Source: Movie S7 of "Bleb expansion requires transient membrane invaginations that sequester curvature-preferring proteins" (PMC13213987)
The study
Blebs are rounded outward bulges that form where the plasma membrane detaches from the actin cortex. The authors film blebs in cultured cells and ask how the membrane and the proteins that prefer certain membrane curvatures are rearranged as a bleb grows.

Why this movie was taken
It is a high-speed view of two such proteins together. Human HT1080 cells co-express GFP-Cav1 (Caveolin-1, an integral membrane protein of caveolae) and mCherry-FBP17 (a cytosolic F-BAR protein that binds curved membrane, used by the authors as a marker of inward membrane tubules). The caption does not give the colours; in a companion movie of the same pair Cav1 is green and FBP17 magenta, so the same is likely here, with overlap white. HT1080 cells were treated with 200 µM CK666 for at least 1 h before bleb imaging. Spinning-disk confocal, one merged close-up panel, 20 frames, clock 0 to 17 s (about 0.9 s per frame). Scale bar 2 µm.

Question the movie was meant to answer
Where and when do the Cav1 and FBP17 signals change during bleb expansion, and how do the two compare in place and time?

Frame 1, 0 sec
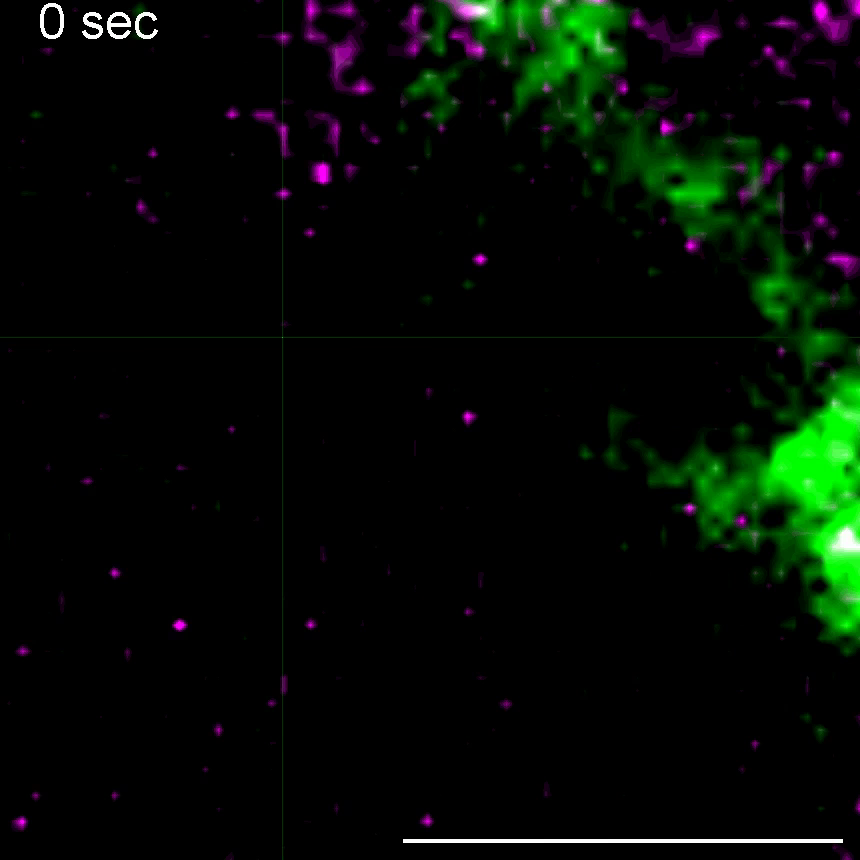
Blebbing begins when the plasma membrane lifts off its contractile actin cortex and cytoplasmic pressure pushes it outward. CK666 inhibits Arp2/3, so these HT1080 cells make less branched actin, which generally favours blebs over lamellipodia. A swelling bleb needs membrane area, and inward folds are one possible store. Cav1, embedded in the membrane, builds caveolae, which in other cells flatten under tension. FBP17 is recruited from the cytosol, and its F-BAR domain binds and helps shape inward tubules. Cav1 must move with the membrane or diffuse within it, whereas FBP17 can also detach, so filming both asks whether inward curvature is lost or redistributed as the bleb expands.

At time zero no rounded bleb is clearly outlined. Cav1, taking the companion movie's channel assignment, marks what is probably the cell margin as a patchy arc, with the cell body on the side where FBP17 flecks are denser. Cav1 is concentrated in one large cluster on this margin, from which a fainter Cav1-bearing strand reaches outward, perhaps a protrusion or membrane fold. FBP17 overlaps Cav1 strongly only at small spots, including one in that cluster, which could be tubules carrying both proteins. Isolated single-channel specks beyond the cell are probably detector noise, so faint FBP17 puncta need caution.

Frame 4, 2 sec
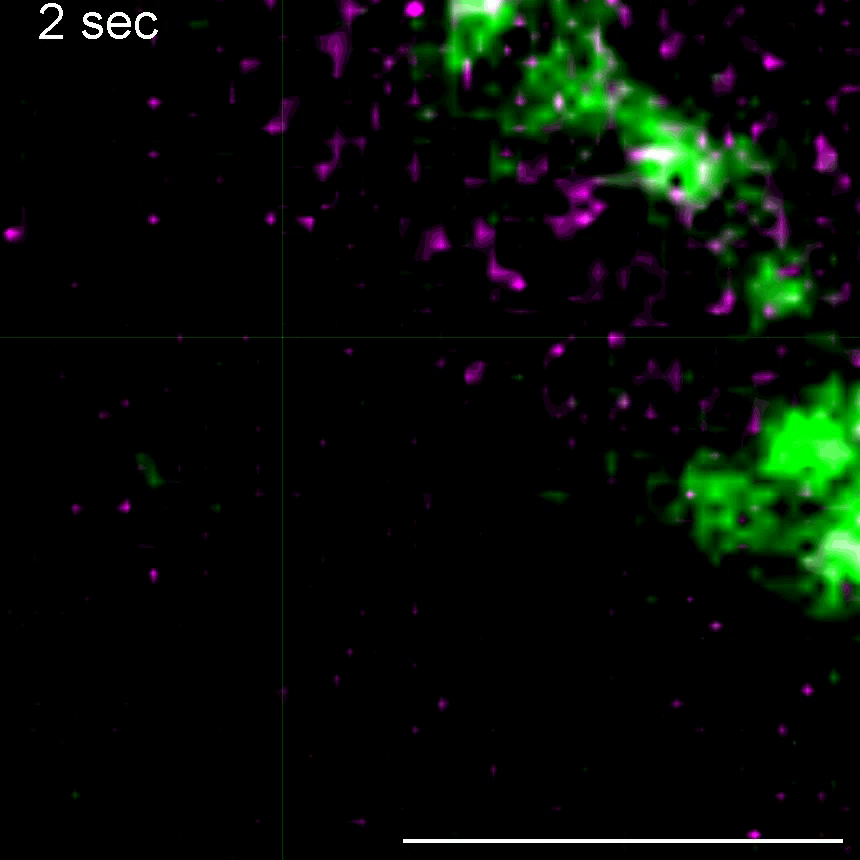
A bleb has probably started. Cytoplasm appears to be pushing out through the stretch of margin carrying the lower part of the Cav1 arc. The evidence is FBP17: scattered flecks appear just outside the arc by 1 s and, by 2 s, reach roughly 1 µm into space that was almost empty, far denser than the background specks. Because FBP17 is partly cytosolic, this sparse signal more likely reports inflowing cytosol than tubules on the new bleb membrane.

Cav1 does not advance with it, and no Cav1 rim outlines the bulge. Instead Cav1 gathers at the presumed bleb base. The even arc condenses into patches, and Cav1 signal on the upper patch rises at least 2.5-fold between 0 and 2 s, while a gap opens beside the large cluster. FBP17 joins this patch from 1 s but is still modest at 2 s, so Cav1 concentrates here at least as early as FBP17. Inward folds forming in Cav1-bearing membrane would do this. Flow along the membrane from the neighbouring arc could supply the Cav1, though membrane moving into focus at the patch and out of focus in the gap could add to the change.

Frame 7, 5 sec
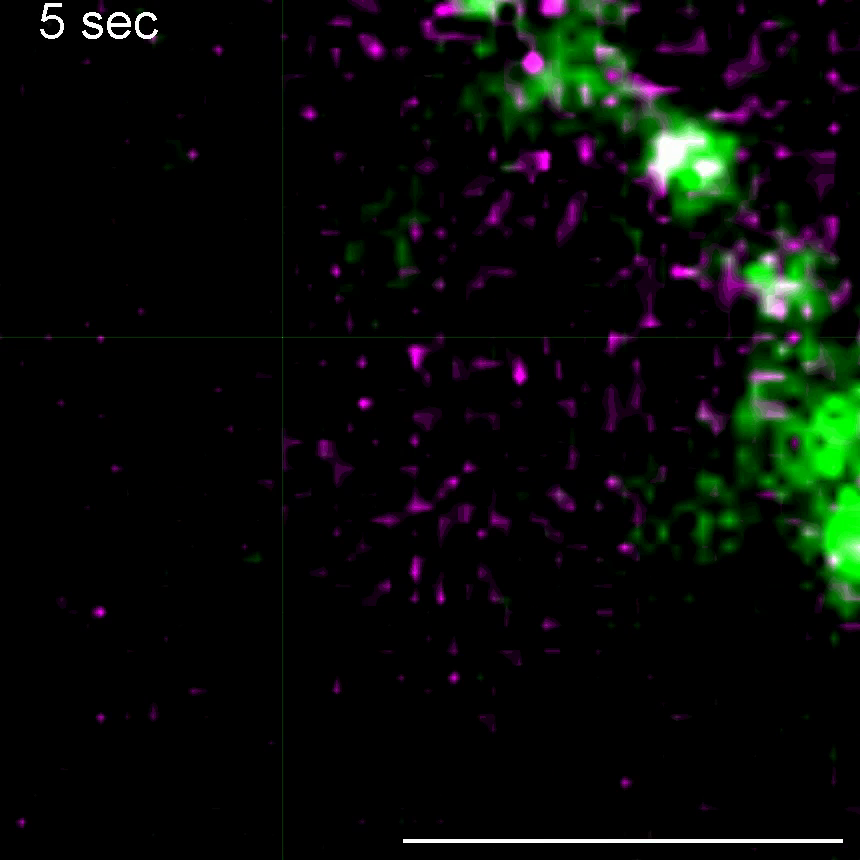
The bleb keeps expanding, and its base is becoming the site where Cav1 and FBP17 meet. Sparse FBP17 flecks now reach about 2 µm beyond the base, up from about 1 µm at 2 s. They fill the bulge rather than tracing its edge, which supports inflowing cytosol. Cav1 remains mostly at the base, with only faint flecks farther out, chiefly along the bleb's upper flank at 5 s.

Both proteins gather on the base patches, with different timing. On the upper patch Cav1 levels off by about 3 s, while FBP17 keeps rising to a first peak at 4 s and eases by 5 s. On the smaller neighbour FBP17 builds through 4–5 s, and Cav1 itself brightens by about half between 4 and 5 s. FBP17 is therefore probably being recruited from the cytosol to inward folds or tubules that are still gaining Cav1, though the merge cannot prove tubule shape.

Cav1 in the outward strand fades stepwise as the bleb swells past it, and the large cluster loosens, consistent with unfolding, spreading or focal drift. Cav1 with some FBP17 partly refills the gap noted earlier, so its depletion there was not lasting.

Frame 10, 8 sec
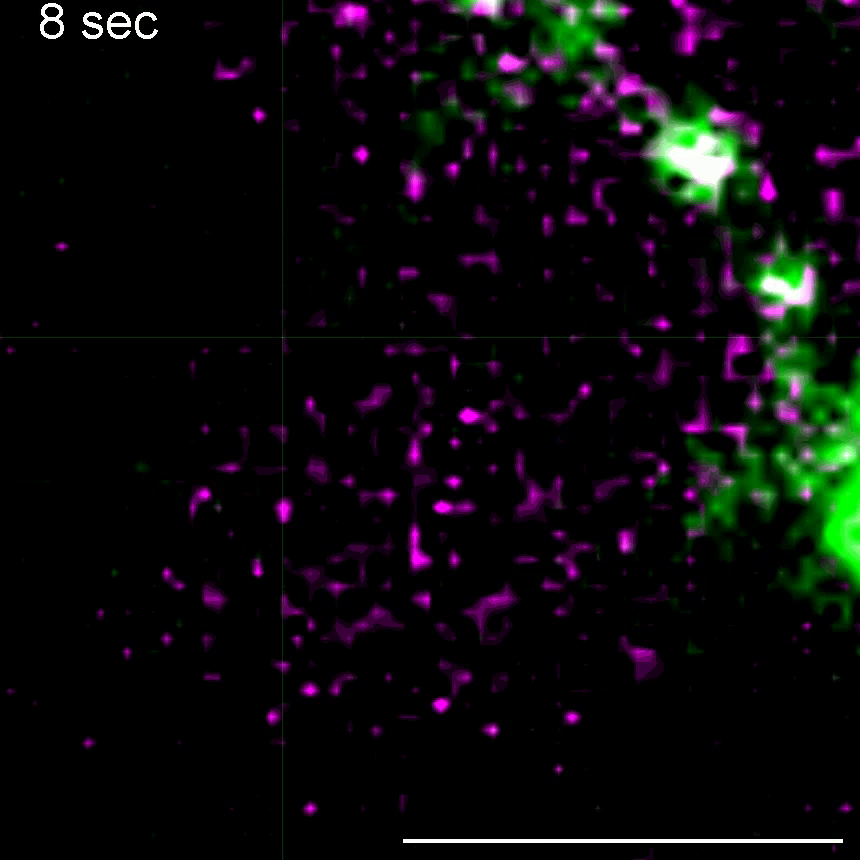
The bleb is still swelling, at a broadly similar pace of 0.3–0.4 µm/s, mainly outward and toward the side of the large Cav1 cluster. FBP17 flecks, probably cytosolic, reach nearly 3 µm from the base, up from about 2 µm at 5 s, and their outer limit is roughly rounded. That limit is approximate, because processing of such weak signal is uneven across the image.

No continuous Cav1 rim follows this front. A faint Cav1 trace does appear along the bleb's upper flank at 7 s, roughly 0.5 µm farther out than those at 5 s, and is gone at 8 s. The expanding membrane is therefore probably poor in caveolae but may carry a little Cav1. Along the base, diffuse Cav1 thins in the upper arc.

The two Cav1 patches stay in place, suggesting they are held by remaining cortex or neck membrane. FBP17 overlap on the upper patch stays weaker through 6–7 s and recovers by 8 s, so its recruitment fluctuates. On the smaller neighbour, FBP17 first lies beside Cav1, mostly on the bleb-facing side, then overlaps it in a compact band at 8 s. FBP17 also begins to mark the upper end of the large cluster at 8 s. This fits FBP17 assembling on local inward folds while the bleb grows.

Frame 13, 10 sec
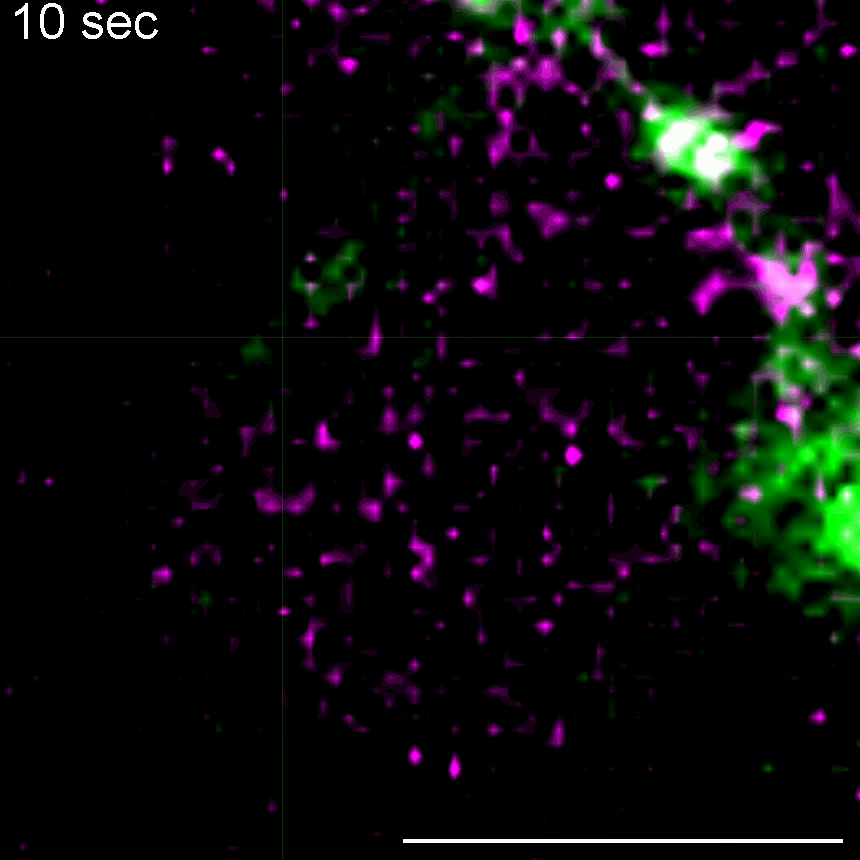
The bleb has stopped expanding in this plane: since 8 s the outer limit of the FBP17 flecks has not advanced, and it stays a little under 3 µm from the base.

The two base patches now diverge. On the smaller neighbour, FBP17 comes to dominate from 9 s as Cav1 falls by about a third, and by 10 s short FBP17 extensions reach toward the bleb. FBP17 is probably assembling on inward tubules or folds there, while Cav1 disperses, moves away or leaves focus. On the upper patch, both proteins stay strong and the overlap lengthens into two foci by 10 s. FBP17 accumulation therefore need not match local Cav1. The upper end of the large cluster keeps scattered FBP17 spots on its Cav1, making it a weaker third site along the base.

Faint Cav1 clusters now lie along the upper outer limit of the FBP17 flecks, the brightest more than 1 µm from the base and near where a trace appeared at 7 s. They suggest that some Cav1 reaches the bleb membrane, perhaps by flow from the upper arc, though a focal shift could also reveal them.

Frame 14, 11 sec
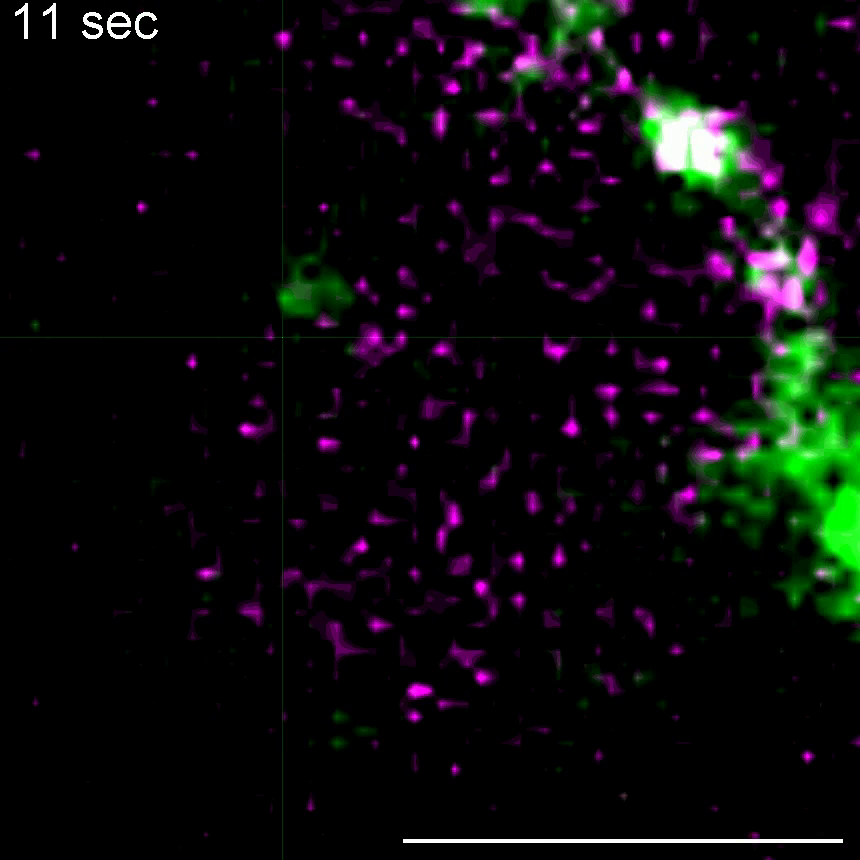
The bleb is holding its size, since the FBP17 flecks, probably cytosolic, still end a little under 3 µm from the base. The brightest Cav1 cluster on the upper outer limit persists, having moved by only about 0.1 µm. This makes noise less likely and fits a little Cav1 sitting in slowly moving bleb membrane, though without a continuous Cav1 rim.

At the base, membrane-bound FBP17 keeps rearranging. On the upper patch, the two foci close into one compact area of strong Cav1 and FBP17 overlap, probably a stable group of inward folds, although saturation hides how much of each protein is there. On the smaller neighbour, the FBP17 mass splits into several foci with Cav1 visible between them. The amount of each protein in the patch hardly changes, so this is rearrangement within one site rather than recovery of Cav1 or loss of FBP17. The FBP17 extension toward the bleb is now only a separate fleck, which weakens my tubule reading; short-lived FBP17 assemblies are equally likely.

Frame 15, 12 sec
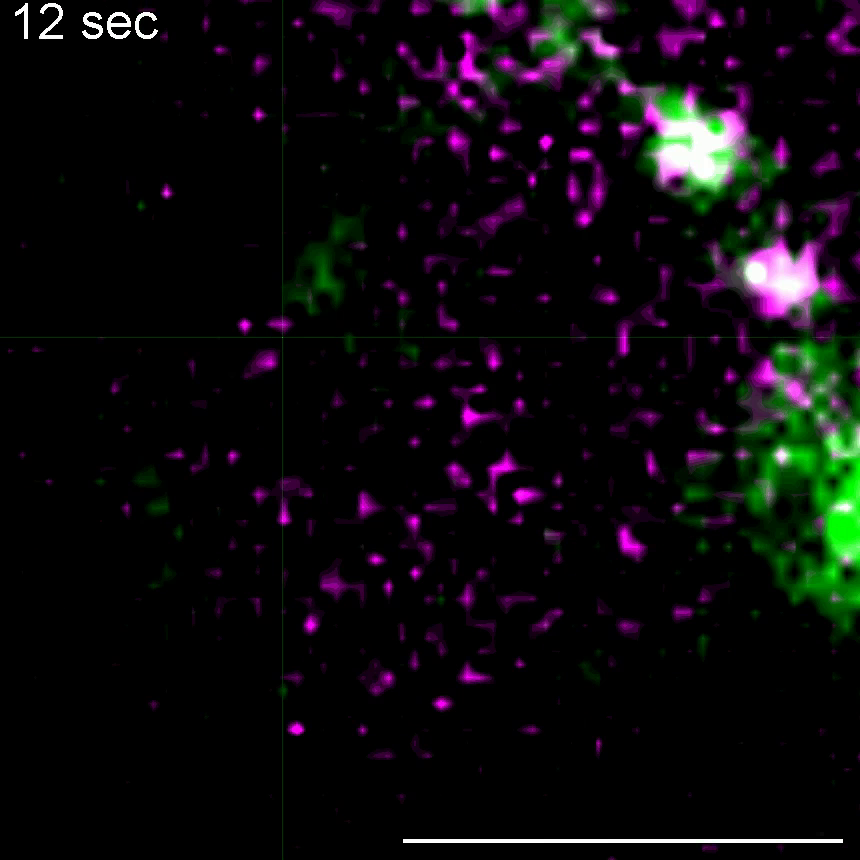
The bleb base is still where FBP17 is concentrating, while the bleb itself has changed little in size. On the smaller neighbour, the separate FBP17 foci of 11 s come together into one compact mass, now strongly overlapping Cav1 and brightest at a round spot on its bleb-facing side. This is more than regrouping: FBP17 signal in the patch rises by about a third and Cav1 by a similar fraction, while FBP17 flecks between the two patches thin. FBP17 is probably being recruited onto, or helping gather, inward folds in Cav1-rich membrane, although folds moving into focus would look similar. The earlier split was therefore brief rearrangement, not disassembly.

The upper patch keeps both proteins, with its overlap again uneven inside. In the bleb, the distal Cav1 cluster dims and lengthens along the outer limit, as membrane-embedded Cav1 might if it were spreading. Other very faint Cav1 flecks lie near the farthest front, but need to persist before they count as a rim.

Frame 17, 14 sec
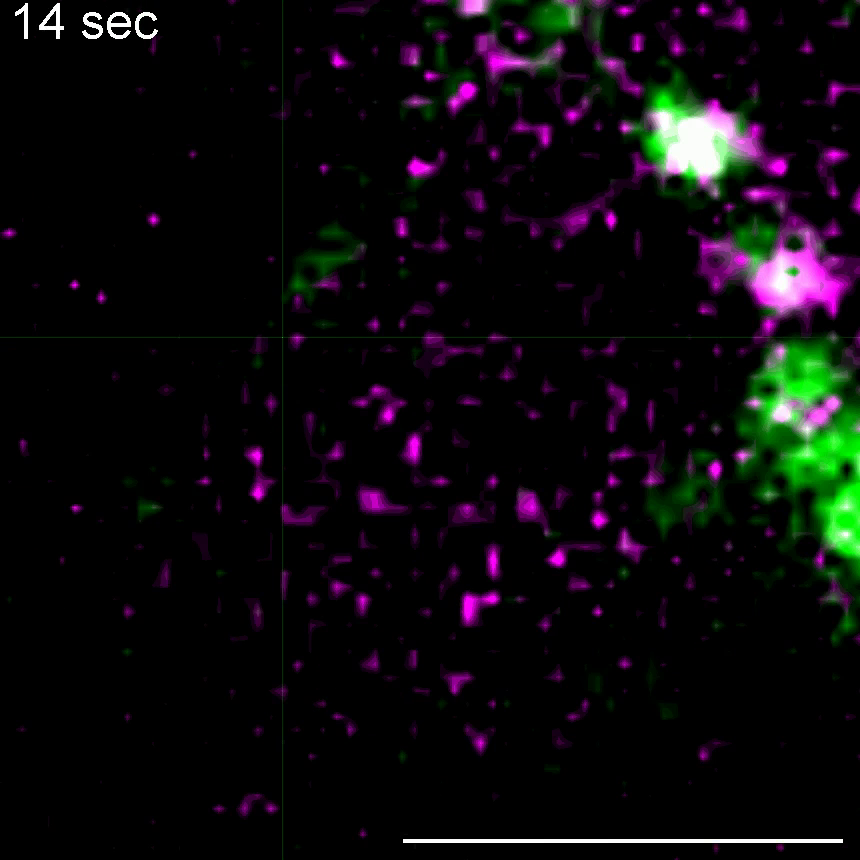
The bleb holds its size, a little under 3 µm from base to outer limit, and its membrane may carry a thin scatter of Cav1. The very faint flecks near the farthest front, which I wanted to see persist, recur close to the same place at 13 and 14 s, and the upper distal cluster stays put. Cav1 is therefore probably sparse on the bleb rather than absent, though without a continuous rim. Similar specks were seen near this front position at 2 s, before the bleb arrived, so the far ones remain less certain than the upper cluster.

At the base, FBP17 stays enriched but reshuffles within a second. On the smaller neighbour, the round overlap spot is gone by 13 s, leaving FBP17 dominant on the bleb-facing side; by 14 s FBP17 spreads wider, with a weak lobe toward the bleb beside a small Cav1 patch. On the upper patch the overlap dips at 13 s and is restored by 14 s. FBP17 also overlaps Cav1 more at the upper end of the large cluster, as several small spots at 13–14 s, so this third site is strengthening. FBP17 is probably exchanging among inward folds held at the neck, although folds crossing the focal plane could look similar.

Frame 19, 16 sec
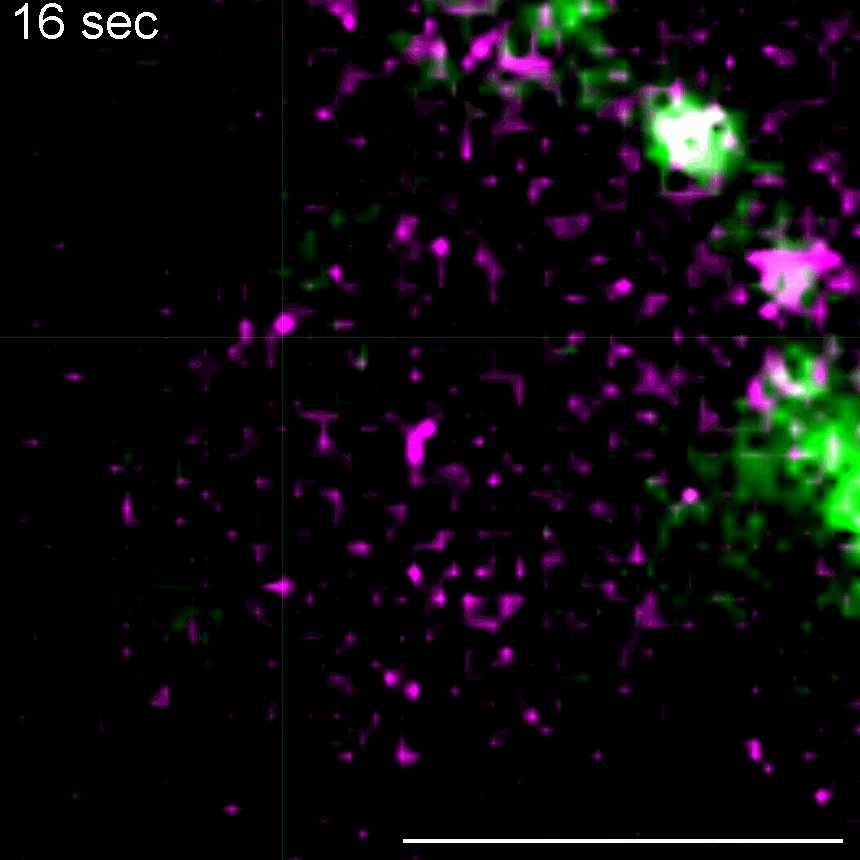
The bleb remains at its plateau, with FBP17 flecks still ending a little under 3 µm from the base, yet the curvature-associated proteins at its neck keep reorganising. On the smaller neighbour, FBP17 loses its weak bleb-facing lobe by 15 s, narrows to a bar, then forms a compact FBP17-dominant mass by 16 s. The lobe was probably a brief assembly rather than a lasting tubule. On the upper patch, both proteins persist, with Cav1 bordering an overlapping core, as if FBP17 occupied only part of a Cav1-rich fold group.

At the upper end of the large cluster, FBP17 overlap drops at 15 s and returns by 16 s, so this third neck site fluctuates like the others rather than being newly formed. Cav1 there extends faintly toward the bleb, consistent with spreading or a focal shift.

The upper distal Cav1 cluster, which I called stationary, is lost by 15 s, leaving only faint traces at 16 s. Cav1 flecks near the front recur at changing positions, so individual ones should not be tracked, and no continuous Cav1 rim forms.

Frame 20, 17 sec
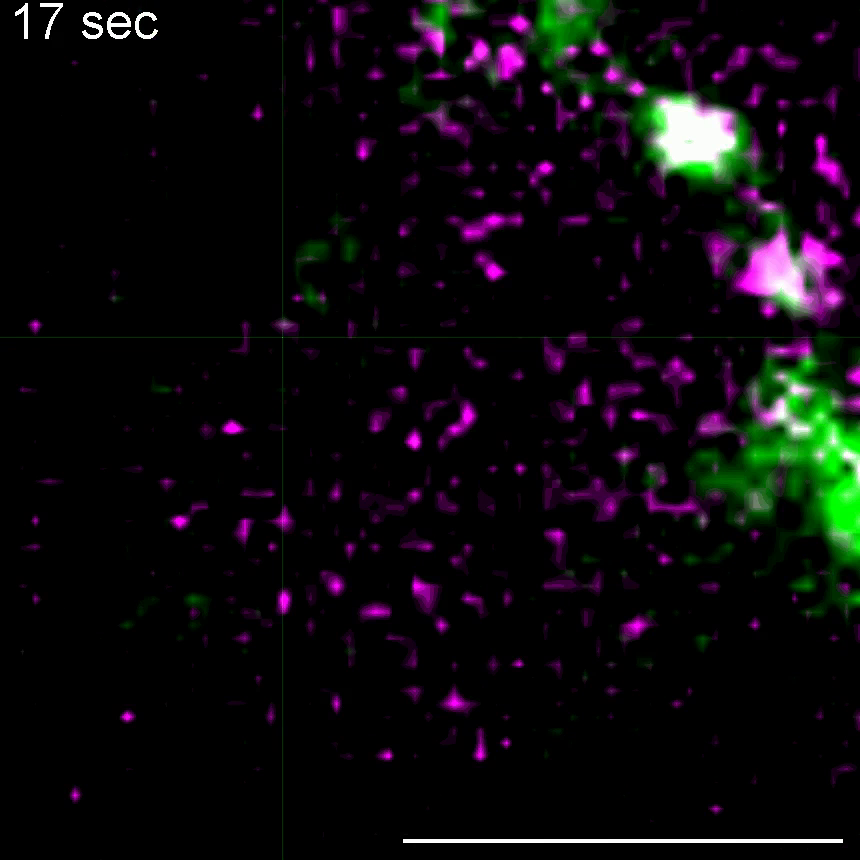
The bleb ends the movie still expanded, with FBP17 flecks reaching a little under 3 µm from the base, so neither retraction nor a restored cortex can be inferred. FBP17 stays enriched at the neck. On the upper patch it fills a more solid overlapping core, still bordered by Cav1. On the smaller neighbour, the FBP17-dominant mass becomes a wedge pointing toward the bleb, with Cav1 overlap strongest on its opposite side; the two proteins probably occupy adjoining parts of one fold group. The third site, at the upper end of the large cluster, persists as several small overlap spots.

Faint Cav1 traces recur near their 16 s positions at the upper and lower front, supporting sparse Cav1 on the bleb. Over 17 s, then, Cav1 first condensed into patches at the base as the bleb emerged, and FBP17 kept accumulating there during and after expansion. Cav1 held steady on the upper patch but declined on the smaller neighbour after 9 s while FBP17 there about doubled. This favours local build-up of inward curvature at the neck over its wholesale loss, although the merge cannot show fold shape.

